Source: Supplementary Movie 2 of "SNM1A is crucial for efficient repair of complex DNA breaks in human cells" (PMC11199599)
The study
The authors disrupt SNM1A, a 5'-3' exonuclease, in cultured human cells, test the response to agents that break DNA, and use a 405 nm laser to damage small areas of living nuclei while filming tagged proteins.

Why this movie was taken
It is a representative laser-damage experiment in cells expressing both EGFP-SNM1A (green) and an RFP-tagged anti-PCNA nanobody (Chromobody, red), which reports the cell's own PCNA. The cells are probably U2OS; the line is not stated for this movie. Three panels, unlabelled: left green, middle red, right the merge. Confocal, 63x objective, 37 °C. The Methods give 80 frames, one every 15 s (about 20 min), with the laser fired after frame 5 at a rectangle inside the nucleus, 1 µm wide and about 6.5 µm long for single cells. The file has 80 frames; no clock or scale bar is printed.

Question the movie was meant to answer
Do the EGFP-SNM1A and PCNA signals change in the nucleus after laser damage, and if so where, when, and how do the two compare?

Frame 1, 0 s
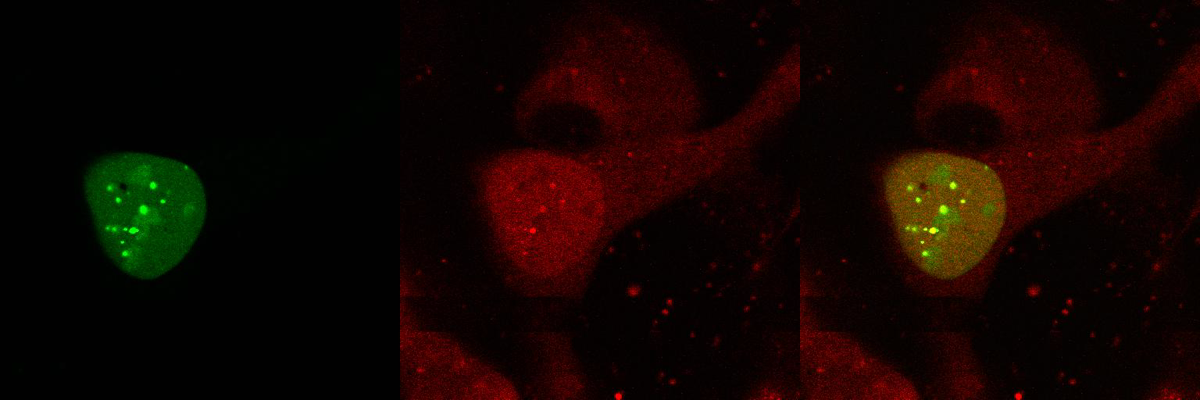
The system is a living nucleus carrying a repair nuclease and the DNA clamp it can bind. SNM1A digests DNA from 5' ends, helps clear crosslinks, binds PCNA and, when PCNA is ubiquitinated, makes a second contact through a ubiquitin-binding finger; it also has a putative poly(ADP-ribose)-binding motif [PMC7607226]. PCNA is a ring loaded around DNA at primer-template junctions, where it tethers polymerases and other partners. The Chromobody follows the cell's own PCNA, though unbound nanobody adds background. A 405 nm laser stripe will create mixed lesions, including strand breaks, testing whether either protein gathers there.

This is the undamaged baseline. One cell clearly expresses EGFP-SNM1A, which is almost entirely nuclear: a diffuse pool, several broad enriched patches that are probably nucleoli, and about a dozen compact foci. In other work overexpressed SNM1A forms such bodies, perhaps as sequestered protein, and its foci need the PCNA-binding motif even without damage [PMC7607226]. PCNA fits that, since it gathers at most of the larger SNM1A foci. The Chromobody otherwise fills the nucleus evenly and does not follow the SNM1A-rich patches, so bleed-through is not its main source. PCNA lacks the crowded replication foci of a clear S-phase pattern, so most is probably mobile, but one optical plane cannot settle the cycle stage. Neither protein forms a stripe, so both pools appear available for recruitment.

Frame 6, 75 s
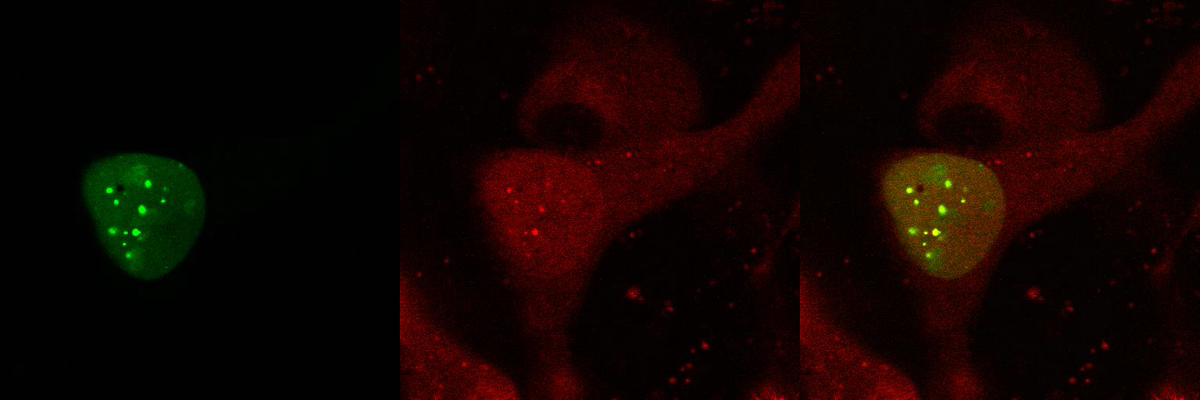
Over the first minute both proteins hold their undamaged distribution, and then the diffuse nuclear pool drops in one step at 75 s, the first frame expected after the laser. EGFP-SNM1A dims through the nucleoplasm, most clearly on the side facing the cell's long process, while its bright foci largely persist. The nuclear Chromobody signal falls too. A loss this abrupt is more likely bleaching by the laser than protein degradation or export. Mobile molecules crossing the irradiated strip would spread the loss, whereas molecules held in foci away from it would be spared.

Neither protein has formed a visible stripe. Any binding may still be too sparse to exceed the bleached background, so this frame cannot rule out early recruitment. Before the drop, the foci shifted only slightly; two neighbouring SNM1A foci came to look like one, through fusion or movement in depth. Most foci are therefore stable, pre-existing assemblies rather than responses to the laser.

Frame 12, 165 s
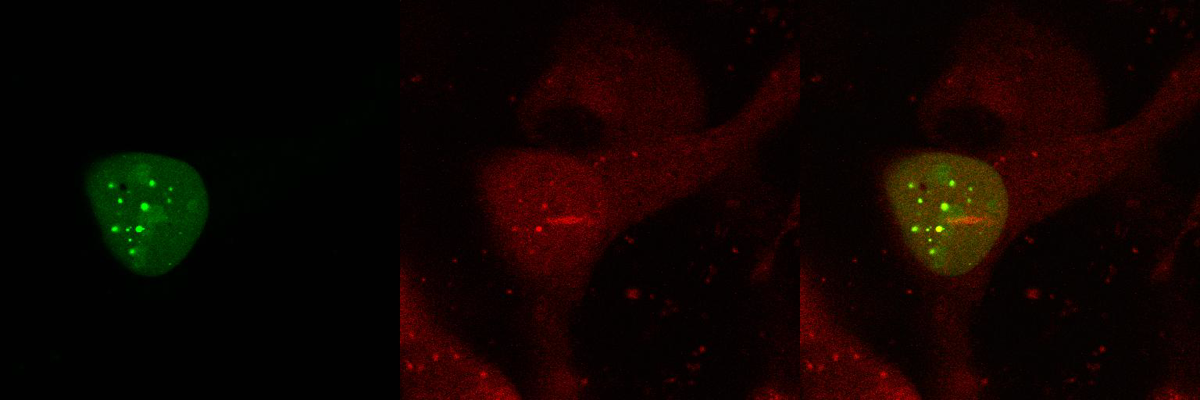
PCNA is now concentrating on the damaged DNA, while SNM1A has not visibly followed. A faint Chromobody line first stands out at 105 s, about 30–45 s after the expected laser shot. It strengthens over the next half minute to about 1.75 times the neighbouring nucleoplasm, then changes little, staying narrow across the half of the nucleus facing the long process. That confinement points to PCNA held at the lesions. In other work, RFC loads PCNA at 3' ends beside gaps, so the delay probably reflects enzymes trimming bases and break ends into loadable substrates before repair synthesis. The Chromobody cannot show whether synthesis has begun.

The SNM1A pool is highly mobile: the half of the nucleus dimmed by the laser at 75 s evens out with the far side by about 105 s. Diffusion alone should therefore have brought SNM1A to the lesions by now, yet EGFP-SNM1A forms no matching stripe, and its foci mostly persist. Early PCNA seems insufficient to gather detectable SNM1A. SNM1A may need further end processing or ubiquitin signals, although its bright diffuse pool could hide weak binding. The stripe also supports the earlier reading that the 75 s dimming marked the laser shot.

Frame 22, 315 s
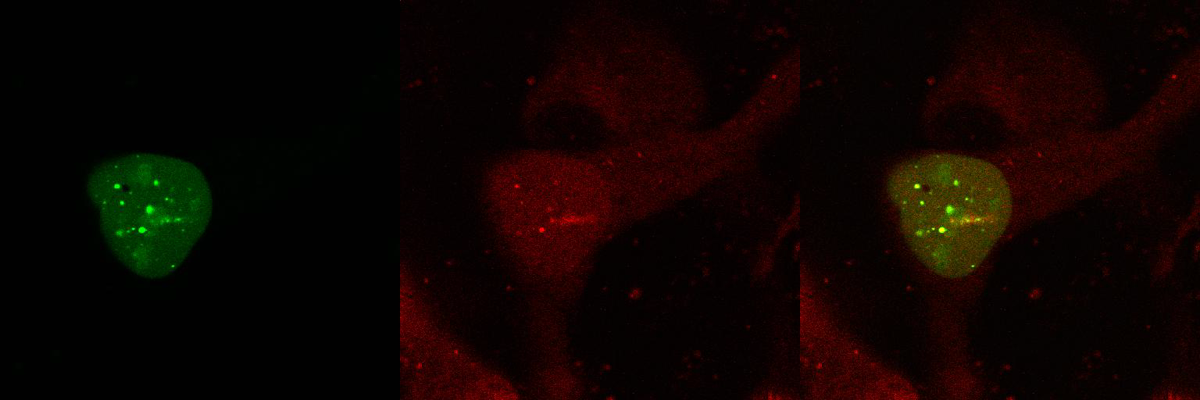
SNM1A is now joining PCNA on the damaged DNA. A faint EGFP-SNM1A line emerges at about 210–240 s, over two minutes after the laser, and strengthens into a beaded stripe by 315 s along the PCNA track. It becomes brighter than the surrounding nucleoplasm, so this is binding rather than only recovery from bleaching. PCNA's stripe was already strong while SNM1A's was absent, which also argues against bleed-through.

The PCNA stripe has stopped growing and looks slightly weaker and patchier, though the Chromobody is fading generally. PCNA loading and release may be near balance. SNM1A's lag fits a need for something beyond PCNA, perhaps ubiquitin marks or processed 5' ends, but slow build-up against its diffuse pool could also delay detection.

Several SNM1A foci toward the nucleus's narrow end dim. They may be releasing protein or leaving the focal plane; transfer to the stripe is not shown.

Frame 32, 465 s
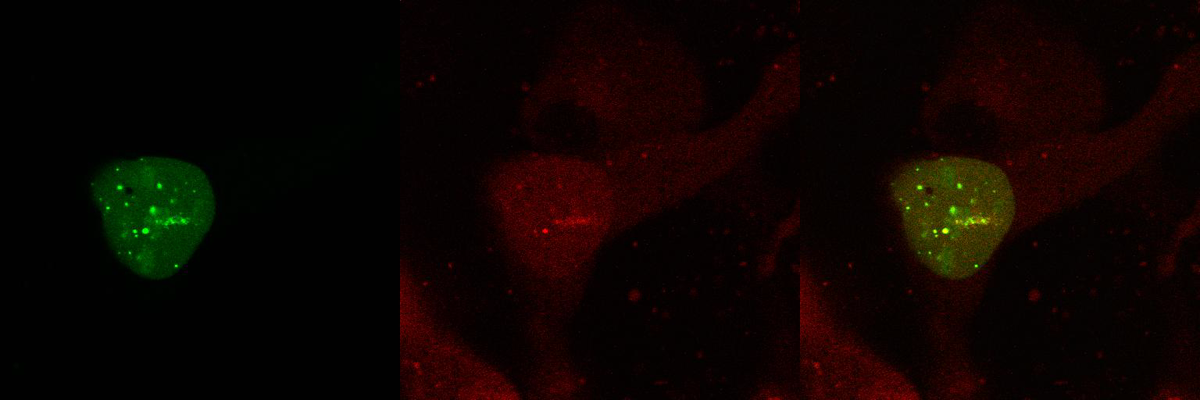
SNM1A keeps building up on the damaged DNA while PCNA holds its place. The EGFP-SNM1A stripe, sparse at 315 s, fills in gradually and by 465 s is a denser row of small beads along the PCNA track, clearly above the nucleoplasm. Binding therefore still outpaces release about six and a half minutes after the laser. The beads may be clusters of lesions or chromatin domains where SNM1A's substrates are concentrated; PCNA looks smoother, so the two need not sit on exactly the same DNA.

The PCNA stripe dims modestly, but the Chromobody also fades in neighbouring cells, so bleaching explains much of this and net unloading is not shown. In other microirradiation studies, PCNA at damage exchanges slowly, so stable retention is as plausible as the loading-release balance suggested earlier. Neither stripe visibly widens, which gives no sign of binding spreading far from the lesions.

Some SNM1A foci, including the large one above the stripe, dim while small ones near the nuclear edge become clearer, perhaps through movement in depth.

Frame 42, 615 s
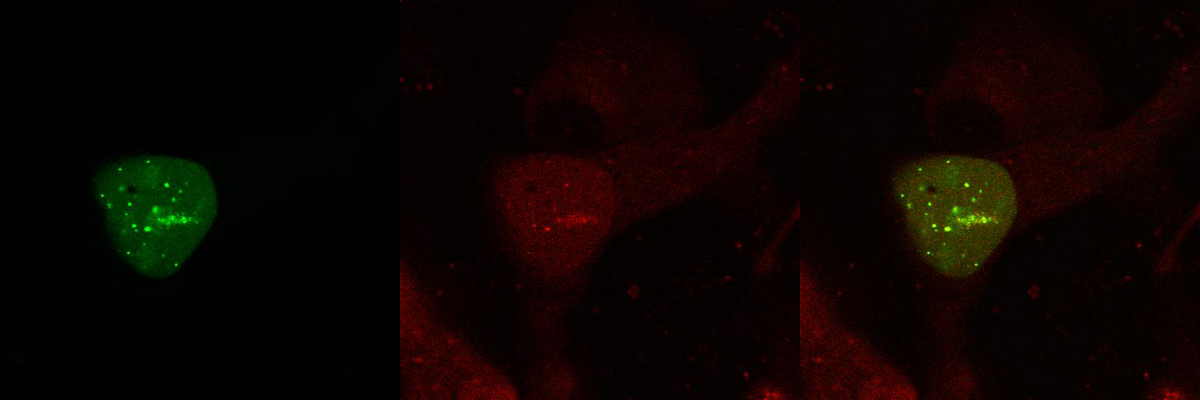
Both proteins remain engaged at the damage about nine minutes after the laser, and SNM1A's build-up appears to be slowing. Its beads merge into a fuller, more continuous band along the PCNA track, but the gain is smaller than before 465 s. Binding may be nearing balance with release as accessible sites fill, while the diffuse nuclear pool remains, so the supply of SNM1A is probably not exhausted.

PCNA stays on the same track despite general Chromobody fading, so most repair sites have probably not cleared their clamps. Its edges look slightly fuzzier, perhaps from chromatin moving or loosening, but the change is too close to noise to show spreading.

Near the stripe's inner end, one of two neighbouring PCNA foci disappears at 570 s and returns by 585 s, while a focus above the stripe sharpens in both markers. Such reversible changes favour movement through the focal plane over assembly or release, supporting the earlier caution about dimming foci.

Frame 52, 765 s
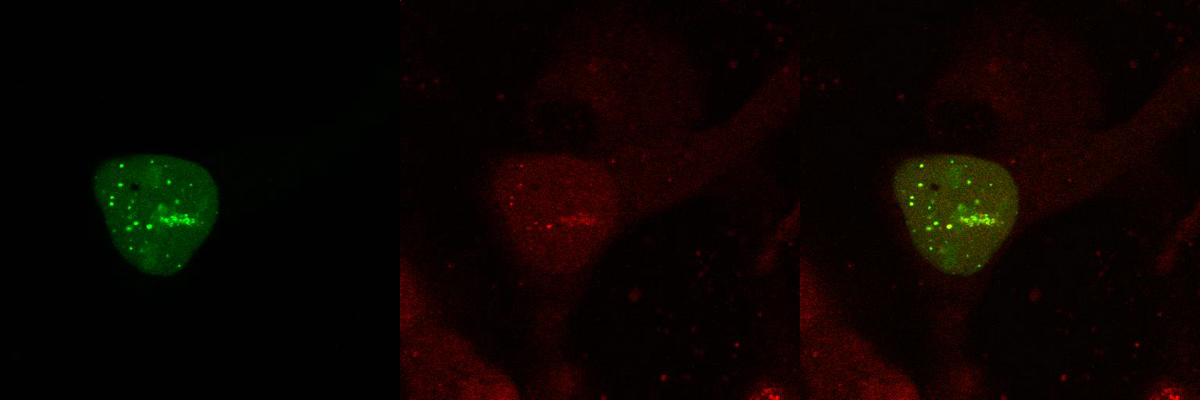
SNM1A is still accumulating on the damaged DNA, more slowly, while PCNA holds its place about eleven and a half minutes after the laser. The EGFP-SNM1A stripe brightens from about 2.4 to 2.6 times the neighbouring nucleoplasm since 615 s. The nucleoplasm itself barely changes, so this is net binding: arrival still outpaces release, and the balance suggested earlier has not been reached. The slow pace could mean that new sites, such as freshly processed ends or ubiquitin marks, are still being made. SNM1A may also exchange with the diffuse pool, which these frames cannot show.

PCNA keeps its position. It is dimmer, but its contrast against the surrounding nucleoplasm stays near 1.75-fold, as it has since about 150 s, so the dimming follows the fading of the whole Chromobody pool and gives no sign of net clamp loss. SNM1A therefore keeps building on an almost constant amount of PCNA. At least some lesions probably remain unrepaired, or their repair complexes have not been dismantled.

Along the nuclear edge opposite the long process, several small foci become clearer in both markers, while the focus above the stripe fades in both. These opposite changes suggest a slight tilt or rotation of the nucleus through the focal plane, although new PCNA gathering at existing SNM1A foci cannot be excluded.

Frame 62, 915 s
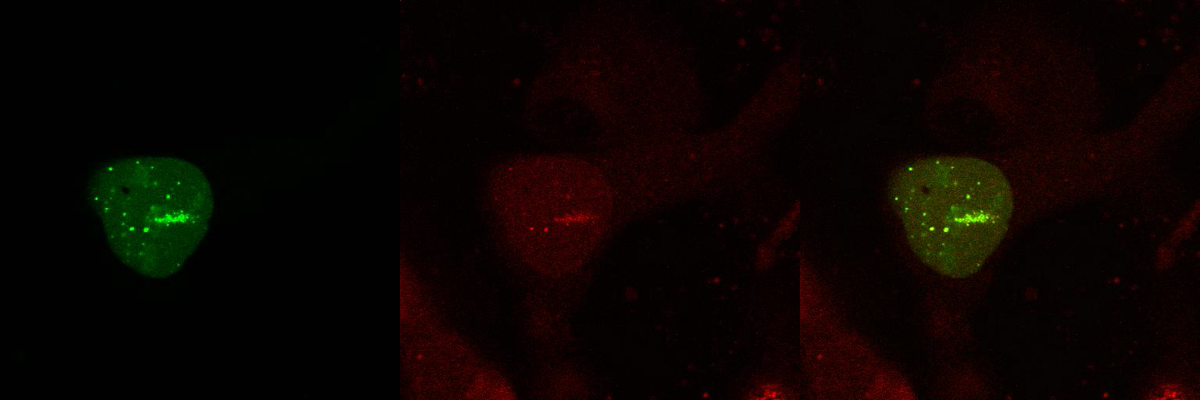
SNM1A keeps loading onto the damaged DNA about fourteen minutes after the laser, with no sign that the repair site is being dismantled. The EGFP-SNM1A band climbs from about 2.6 to 3.1 times the neighbouring nucleoplasm between 765 and 915 s as its beads run together. Much of the rise is in the stripe itself, because the diffuse pool fades only slightly. Binding has therefore not yet come into balance with release, although a small change in focus could add to the gain.

PCNA persists on the same track and keeps its contrast against the fading nucleoplasm, so its dimming still needs no clamp unloading. Its brighter stretches now lie where SNM1A's beads are, whereas the two patterns matched only weakly when SNM1A first arrived. Both proteins may be concentrating in the same lesion clusters or chromatin domains.

The nucleus shifts slightly and its edge nearest the stripe indents briefly around 840 s, perhaps under cytoskeletal force. Both stripes travel with it, as expected for proteins held on chromatin. Neither spreads, which weakens the earlier hint of fuzzier PCNA edges.

Most edge foci that had become clearer by 765 s now fade in both markers, while two near the stripe's inner end remain. That favours nuclear tilt over new PCNA gathering at those edge foci.

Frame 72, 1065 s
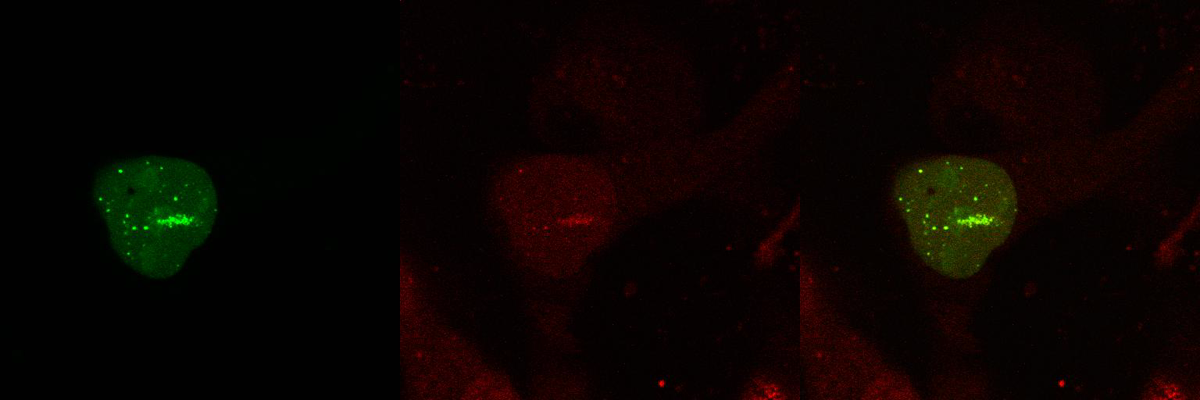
SNM1A's build-up on the damaged DNA levels off in this interval, about fifteen minutes after the laser. The EGFP-SNM1A band makes a last small gain to about 3.2 times the neighbouring nucleoplasm by roughly 960 s and then holds there to 1065 s, keeping its length and position. Binding and release now look balanced, perhaps because the available sites are filled or no new ones are being made. A steady band does not mean the same molecules stay put.

PCNA still marks the same track. It is fainter, but so is the Chromobody in the nucleoplasm and neighbouring cells; its contrast against the nucleoplasm is about twofold, no lower than when the stripe formed. That argues against substantial net unloading, although the bound and free nanobody may not bleach equally.

The nuclear edge below the stripe's outer end bends inward by about 975 s and remains indented, to varying depth, through 1065 s. Unlike the brief dent near 840 s, this one lasts, probably because the cytoskeleton or nearby cell edge is pushing on the nucleus. The stripe stays coherent as the outline changes, as expected for chromatin-bound proteins.

The paired foci near the stripe's inner end shrink in SNM1A and fade more strongly in PCNA, while small foci nearby come and go. Movement in depth plus bleaching could explain this, although local PCNA release remains possible.

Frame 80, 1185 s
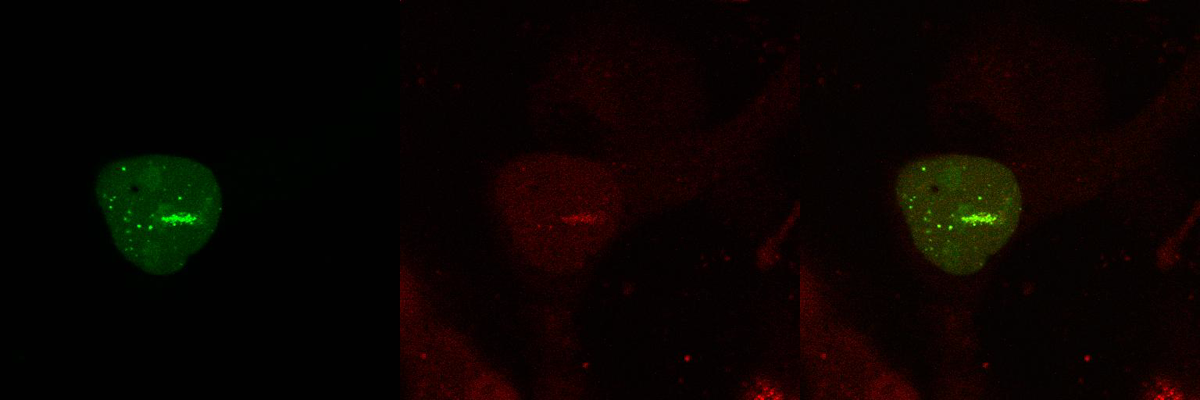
SNM1A and PCNA are still bound to the damaged DNA at the end of the movie, over eighteen and a half minutes after the laser. The EGFP-SNM1A band remains dense, confined to the original track and about 3.3 times brighter than the nucleoplasm, so its plateau has lasted nearly four minutes. PCNA persists beneath it as a fainter line whose contrast against the dim Chromobody background is undiminished. Repair at this site is therefore probably unfinished, or its proteins outlast the chemistry. PCNA arrived first and SNM1A over a minute and a half later, an order compatible with PCNA helping recruit SNM1A, but one cell without a binding mutant cannot show dependence.

The nuclear edge below the stripe becomes shallower by 1185 s but stays indented, so the pressure on it has probably eased only in part. The larger SNM1A foci are much reduced and small foci lie mainly on the side away from the stripe, while the brighter edge focus fades a little in both markers. Slight nuclear tilt could account for this without new damage.

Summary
A 405 nm laser breaks DNA within a strip of one living nucleus, and two mobile nuclear proteins gather there in sequence. Before damage (0-60 s), EGFP-SNM1A is diffuse with broad, probably nucleolar patches and compact foci; the PCNA Chromobody is mostly even, with spots at most of the larger foci. At 75 s both diffuse pools drop abruptly, probably bleached by the laser, and SNM1A's local dip refills by about 105 s. PCNA forms a narrow line by 105 s and levels off by about 135-150 s, when SNM1A has none. SNM1A appears on the same track at 210-240 s and keeps building, to about 3.2 times the nucleoplasm near 960 s, then holds to 1185 s. PCNA dims only as fast as the Chromobody pool fades, keeping a contrast of about 1.75-fold until late and about twofold at the end. In other work, RFC loads PCNA at primer-template junctions, and SNM1A binds PCNA and ubiquitin and digests 5' ends. The movie shows arrival and retention; it does not show digestion, repair synthesis or completed repair.

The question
Yes. Both proteins accumulate in the irradiated strip, on largely overlapping tracks, and neither visibly spreads beyond it. PCNA is detectable about 30-45 s after the expected shot; SNM1A follows over a minute and a half later. The 165 s frame is decisive for order, because PCNA has a stripe and SNM1A has no clear one; it also argues against bleed-through. The 315, 615 and 915 s frames show SNM1A building up, and 1065 and 1185 s show both retained.

The movie answers where and when clearly for this cell, but the comparison only partly. SNM1A's diffuse pool could delay its detection, exchange cannot be read from a steady band, and one cell cannot show typical timing or dependence on PCNA. In the study's other laser movie one cell shows an SNM1A band within about 60-75 s of the shot, so the delay here is not universal.

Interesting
First, SNM1A keeps accumulating for over ten minutes after PCNA stops growing. Because its bleached pool refills within about 30 s, diffusion is unlikely to limit it; a later signal, such as ubiquitin or processed 5' ends, may. The kinetic mismatch is fairly certain here; its cause is not. Mutants in SNM1A's PCNA- and ubiquitin-binding motifs and its nuclease site, with bleach-corrected curves from many cells, would separate these.

Second, the SNM1A foci in this plane together lose more than half of their signal between 240 and 1185 s, an amount similar to the stripe's gain. After ionizing radiation, other work saw large SNM1 bodies decrease as small repair foci increased [PMC7607226], so foci might supply SNM1A to damage. Nuclear tilt and bleaching could explain much of this, so confidence is low. Photoactivating SNM1A within foci and filming z-stacks would test transfer; PML and γH2AX staining could help identify the foci.

Third, SNM1A's beads and PCNA's bright stretches match poorly when SNM1A first arrives but coincide closely after about 750 s. The two proteins may converge on the same lesion clusters or chromatin domains as repair proceeds. Confidence is moderate for the late match and low for the convergence, given Chromobody noise. Super-resolution imaging of both proteins with RPA and γH2AX would test this.

